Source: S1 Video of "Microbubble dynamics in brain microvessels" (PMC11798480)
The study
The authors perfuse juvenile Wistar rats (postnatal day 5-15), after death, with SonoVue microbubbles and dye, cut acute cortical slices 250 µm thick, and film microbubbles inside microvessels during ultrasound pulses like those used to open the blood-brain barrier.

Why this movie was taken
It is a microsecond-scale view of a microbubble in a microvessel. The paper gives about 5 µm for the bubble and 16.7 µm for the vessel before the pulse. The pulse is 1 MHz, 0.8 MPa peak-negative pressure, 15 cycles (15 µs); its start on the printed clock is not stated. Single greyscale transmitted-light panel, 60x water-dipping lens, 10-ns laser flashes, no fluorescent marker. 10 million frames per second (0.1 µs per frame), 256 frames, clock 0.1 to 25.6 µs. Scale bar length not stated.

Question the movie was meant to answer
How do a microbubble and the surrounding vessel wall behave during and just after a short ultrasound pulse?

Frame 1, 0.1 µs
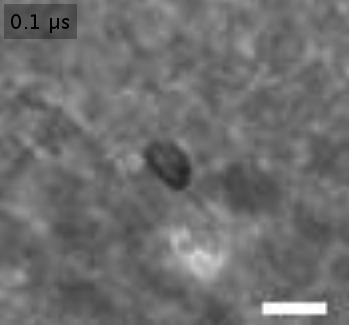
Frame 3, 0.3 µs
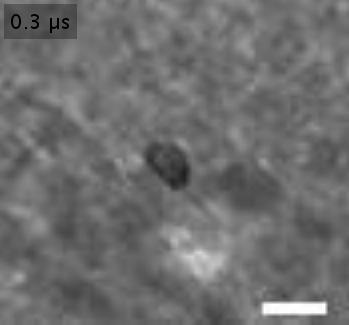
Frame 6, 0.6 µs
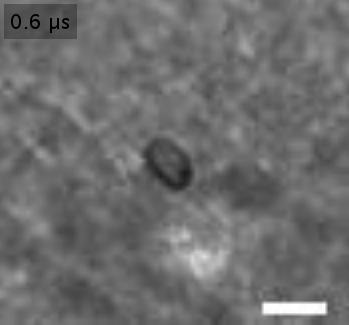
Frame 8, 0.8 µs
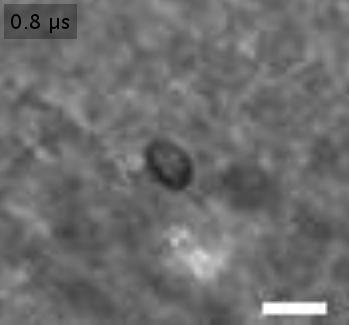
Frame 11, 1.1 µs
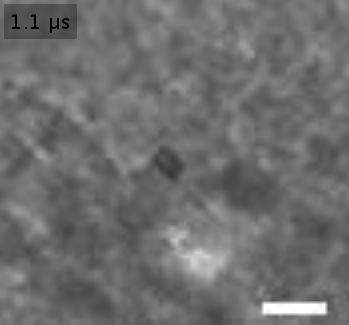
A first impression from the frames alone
One-sided tissue creep remains after the drive stops. Seen: cycle-averaged tissue displacement accumulates to roughly 0.7-0.9 µm, is smaller in more distant tissue, and is still about 0.7-0.8 µm through the last 7 µs. The companion clips reportedly return to within about 0.1 µm. Inference: cyclic loading drives a local, direction-biased displacement through radiation force, viscous ratcheting or matrix failure. A residual strain of this kind could matter to junctions more than peak stretch. Because the tissue is post-mortem, the response is passive.

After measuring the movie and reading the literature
Brain tissue dragged by bubble, already springing back
In one film, a 15-microsecond ultrasound pulse pulls the tissue around a bubble-bearing brain vessel unevenly by nearly a micrometre, and once the sound stops the tissue starts moving back, so a lasting deformation is not shown (nor fully excluded, because the film ends too early).

What could not be tested comes first. The film ends about 9 µs after the drive, no clip follows the same site for longer, and the sound direction is not stated for this one. So neither the cause nor a small permanent set can be settled.

What is seen: in this movie the tissue is displaced lopsidedly during the pulse. Relative displacement grows from 0.02 to 0.41 µm rms, against 0.08 µm between early frames; a known warp was recovered. The upper left moves about 0.8 µm toward the lower right, the upper right about 0.5 µm right, the lower left hardly at all. Tissue beyond the blunt end goes toward the bubble.

'Remains' is the weak word. In five successive windows after the drive the relative displacement falls steadily from 0.42 to 0.315 µm and the displacement gradient, immune to any rigid shift, from 2.76 to 2.04%. This holds with another reference and with any quadrant removed. A reversed reference shows 7, 15, then 23% of the path home covered. Tissue sharpness does not change over that time. Against this, three quarters of the displacement is still present, and the right and lower-left sectors do not shrink in raw terms.

Across movies, build-up repeats in S3 and S7 but not S2: 2 of 3 others. Return is testable only in S3, where it occurs at a tenth of a micrometre. S7 ends with its drive. The companions therefore do not show fuller recovery; they were displaced less. Counts of shrinking patches are not proof, since noise-level S2 gives 30 of 36.

My inference is viscoelastic drag: radiation force on a strongly oscillating bubble pulls wall and tissue, which then recoil. The bubble ends about 1.3 µm right of its start, and sound runs left to right in the setup drawings. The upstream motion toward the bubble fits this poorly, and depth motion or vessel reshaping may share in it.

The films were registered to a small region away from the bubble, so 'smaller in distant tissue' may partly be built in. The paper tracks only bubble and wall in this movie (Fig 2A) and maps tissue only in millisecond films (Fig 4). The nearest paper I opened, PMC7605868, reports push, creep and return within 1-2 ms in hydrogel. New here is only the microsecond tissue map in brain, strong in one movie. Matrix failure, junction damage and lasting strain are not shown.

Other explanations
1. Permanent strain, matrix failure or ratcheting as the main cause (about 8%). For: about 74% remains at the last frame; S7's vessel is drawn bent after its bubble leaves; an S3 fit with an offset gave a floor of 0.041 ± 0.012 µm, below the 0.08 µm noise measured in the main movie. Against: steady shrinkage here with no flattening. A permanent fraction is not excluded; the fit with offset failed for this movie.
2. Whole-slice motion or motion correction as the whole effect (about 5%). The authors registered each film to a small region away from the bubble, so absolute zero and 'less in distant tissue' depend on where it lay. Against: the 2.8% gradient and its decline survive any rigid shift.
3. Focus or out-of-plane change, or refraction, as the main cause (about 12%). For: a texture-sharpness ratio in tissue falls slightly, 0.275 to 0.266, during the drive and is 0.270-0.271 afterwards; the bright patch changes shape. Against: sharpness is flat after the drive while displacement falls by a quarter. Depth motion cannot be measured in one plane.
4. Something else, including vessel draining or reshaping pulling tissue inward (about 5%): fits the inward upstream motion; untested.

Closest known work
Nearest: PMC7605868 (opened, keyword passages), same laboratory. Single microbubbles driven by radiation force deform hydrogels by micrometres, sometimes after only tens of µs, then relax near the start, typically over 1-2 ms, with a small final offset that may be plastic or geometric. Same: push, creep, return. What is left as new: a tissue displacement map in a brain slice at 0.1-µs steps, and the beginning of its return, in one strong movie and one weak one.
PMC11798480 (source, opened): millisecond maps only.
PMC10945333 (opened, keyword passages): chick-membrane vessels at 1-3 MPa; wall deformation and extravasation, no residual tissue map in the passages returned.
PMC5038340 (opened, keyword passage): bubble at 17-20 kHz on a gel, viscoelastic waves.
PMC10565720 (abstract only): cell strain near microbubbles at ultra-high speed.

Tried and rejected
Frozen residual: rejected as the reading of this clip; displacement falls with two early references, a reversed reference, a shift-proof gradient and each quadrant removed. Uniform shift: rejected. Post-drive focus drift: no sharpness change to match. Duplicate frames: none. Quoting a permanent fraction: the offset fit failed. 'Companions return to 0.1 µm' as a contrast: S3 never exceeded about 0.12 µm rms and S2 stayed near its noise (0.11-0.13 µm, no trend, on the sparse grid of), so they were weakly displaced, not better recovered. A slip plane across the vessel: patches scatter and correlation is poor downstream; not claimed. A first, larger version of a check returned no output.

